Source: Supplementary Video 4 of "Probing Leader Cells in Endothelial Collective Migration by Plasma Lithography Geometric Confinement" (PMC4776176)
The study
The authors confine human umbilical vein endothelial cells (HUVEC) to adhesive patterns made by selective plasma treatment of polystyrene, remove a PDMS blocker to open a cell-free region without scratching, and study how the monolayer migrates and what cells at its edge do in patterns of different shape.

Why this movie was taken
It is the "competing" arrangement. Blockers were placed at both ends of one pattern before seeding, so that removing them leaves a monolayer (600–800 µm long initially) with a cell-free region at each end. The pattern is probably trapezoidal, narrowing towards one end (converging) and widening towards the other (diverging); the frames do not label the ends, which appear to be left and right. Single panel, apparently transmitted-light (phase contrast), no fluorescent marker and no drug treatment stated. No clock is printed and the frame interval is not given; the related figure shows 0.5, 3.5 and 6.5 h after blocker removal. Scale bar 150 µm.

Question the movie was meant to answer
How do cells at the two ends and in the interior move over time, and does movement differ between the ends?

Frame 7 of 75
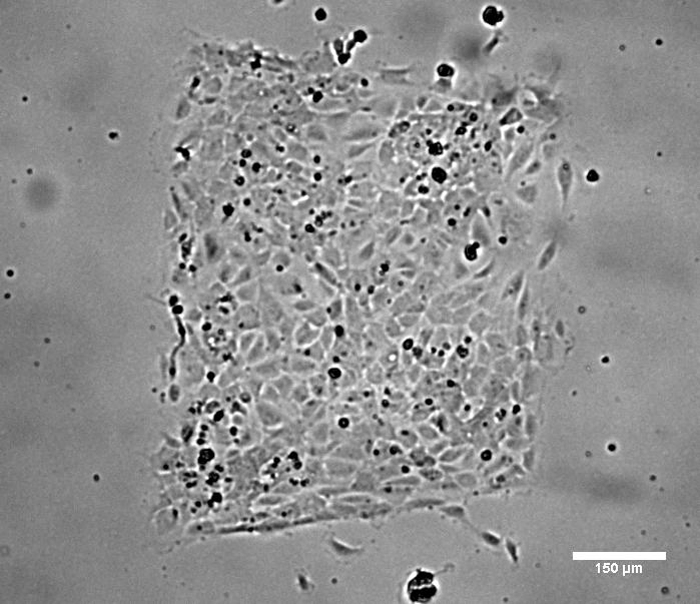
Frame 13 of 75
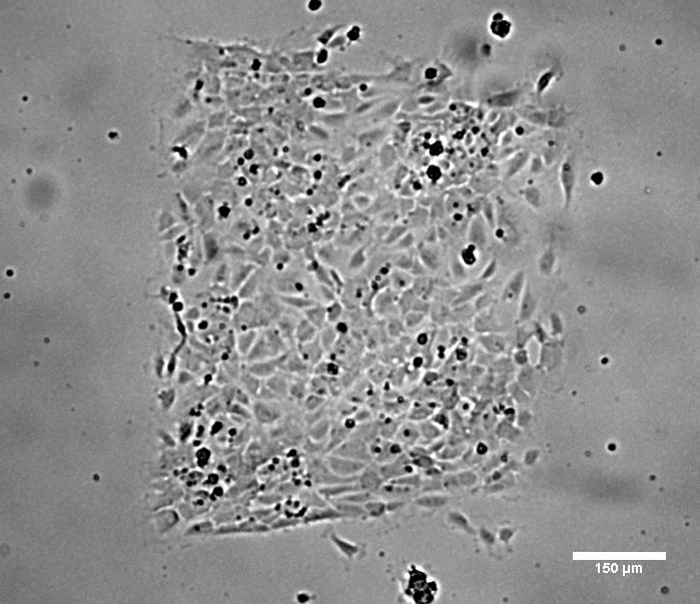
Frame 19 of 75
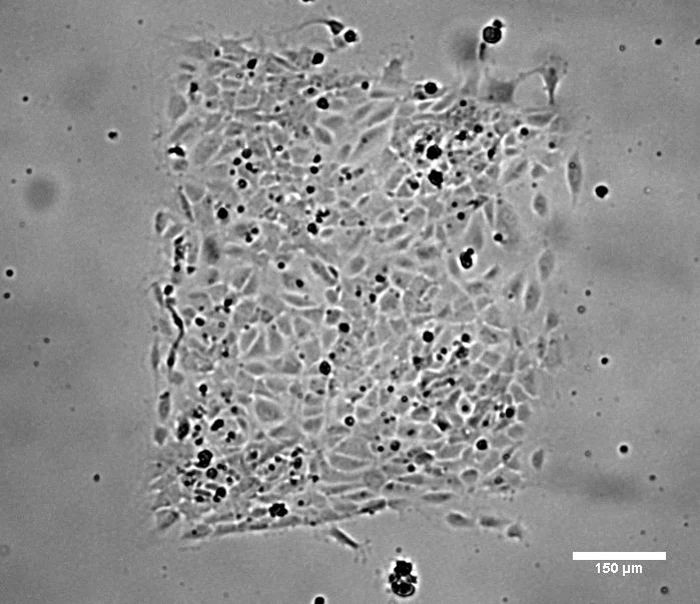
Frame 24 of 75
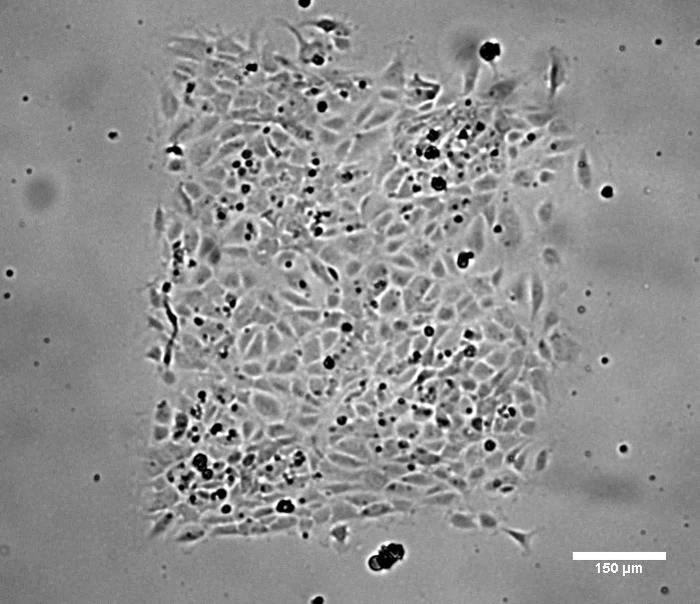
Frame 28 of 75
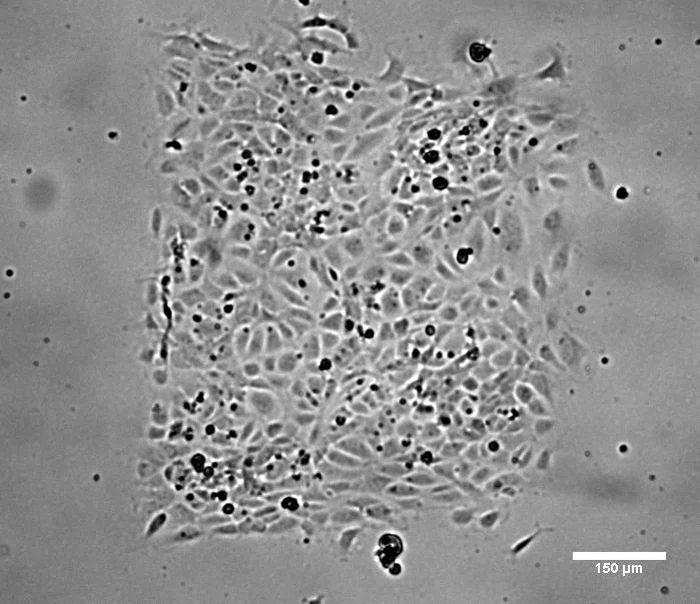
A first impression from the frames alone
A dark body rides ahead of the right front, then reverses, as if tethered to a cell's invisible leading edge. The dark round body starts beyond the margin and moves outward smoothly until about frame 47 (roughly 130 µm by the scale bar). It then drifts back by roughly 30 µm to about frame 64 and moves outward again by frame 75. Most of the way it stays a few tens of µm ahead of the outermost spindle cell, while other particles in the free zone hardly move until cells arrive. Motion that follows the scout and then reverses is hard to explain by fluid drift. The body may be stuck to a thin lamella or tether that phase contrast barely shows, so the true leading edge would lie well ahead of the visible cell body. It could also be a rounded living cell connected to the scout.

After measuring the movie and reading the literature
Migrating cell moves, then collects, a loose body
In one movie, a round dark body (perhaps a dead or rounded cell) moved outward ahead of one migrating blood-vessel cell, then came back to that cell as its faint front edge appeared to reach past it, and then moved on with it.

What could not be tested comes first: nothing labels membrane or actin, the body's identity is unknown, and the frame interval is not given. So the path is shown; its cause is inferred.

The path is real. The body travels 134 µm outward, pauses in frames 45-52, returns 34 µm by frame 62 and advances 13 µm again. Seven small particles move at most 2.6 px, and a speck fixed to the dish stays in place as body and cell pass it.

The useful comparison is with the scout cell, which never reverses. It stays 43-68 µm behind the body for 39 frames; the body then draws ahead to 88 µm; then it travels back while the cell keeps coming, ends beside the cell's nuclear region and moves on with it. The return is therefore not a recoil shared with the cell.

A likely cause is that a thin margin reached past the body and carried it inward. Faint arcs around and beyond it are visible in frames 53-59, and activity in the rows above it first passes clearly beyond it at 53-57. Rearward carriage from the edge is known for beads (PMC5299216), and astrocytes gather dead cells (PMC3312890).

Of four bodies followed, all four moved with a cell after contact. Three first moved back toward it: this one, a second in the same movie (17 µm) and one in Video 2 by eye. In Video 3 the body, still to frame 55, went sideways and outward instead. Those other three were still until touched. Only one of four travelled ahead of a cell, so the outward phase is a single case.

That phase is also where evidence conflicts. In rows above the body, activity keeps level with it at most sampled frames to 37, but that is the side of the scout. In rows below, it lags by 20-47 px at frames 21, 25, 41 and 45; in 41-45 it lags above too. Quadrant differences fade in 25-46. Velocity correlation is 0.72 in frames 1-45 but 0.31 detrended and 0.25 overall. A strand was not seen, though that search had no positive control. A tether, self-movement or rolling in fluid all remain possible.

So the first reader's motion is confirmed, the hidden margin is partly supported, and the tether is unproven. The paper's figure for this experiment, Fig 6, and the text read do not report it. Probably ordinary cell-surface transport, preceded by one unexplained outward ride.

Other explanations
Outward phase: 1. tether or filopodium, about 20%. For: body-cell vx correlation 0.72 in frames 1-45. Against: both speed up together; detrended r 0.31 (above all circular shifts, few independent points); 0.25 for the whole movie with 40% of shifts as large; -0.15 in 45-74; no strand in body-aligned averages. Not excluded, least of all in 41-47. 2. Living rounded cell moving itself, about 15%. For: about 18 µm across, turns, moves 5.8 µm/frame while the scout does 2.2. Against: never spreads or shows protrusions. 3. Fluid drift or rolling, about 15%. For: irregular early steps (median 2.7 µm/frame in 1-13; 10 px jump in y at 13-14), drifting specks in 17-24. Against: fixed particles show no general disturbance, though they may be stuck down, so this is weak.
Return phase: strand shortening about 20%; self-movement about 10%; fluid under 5%. Retrograde flow and a shortening strand cannot be told apart without a membrane or actin label.
Stage drift, splice or tracking error: excluded.

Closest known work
Nearest opened: PMC5299216 (passages). Beads (poly-d-lysine) placed at the lamellipodial edge of Swiss 3T3 cells move rearward at 46 nm/s, like actin; it states small objects bound near the edge are carried toward the nucleus. Same: edge-to-nucleus travel. Differs: about 1 µm coated beads, actin and drugs tested, no outward phase.
PMC3312890 (opened, passages): astrocyte processes adhere to free-floating dead cells and gather them to the cell body. Same: corpse-sized object collected. Differs: non-migrating astrocytes, engulfment shown.
PMC5712531 (abstract only): endothelial and other non-professional phagocytes engulf apoptotic cells.
PMC4776176 (source, opened).
Left as new: only the long outward travel of one cell-sized body ahead of an endothelial scout before capture (1 case). Eight searches of titles and abstracts of open papers found no report of it; older classic work was not reachable.

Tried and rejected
Whole-movie velocity cross-correlation: uninformative (0.25; 40% of shifts as large). Body-aligned averaging for a tether: no strand visible, but no known tether was used as positive control, so this does not exclude one. Activity front over the full band: may include the body's halo; replaced by bands 18-34 px off the body. First quadrant test crashed, rerun. Threshold tracks of the Video 2 body after frame 18 and the Video 3 body after about frame 57 are unreliable once cells touch them; later motion there is by eye.

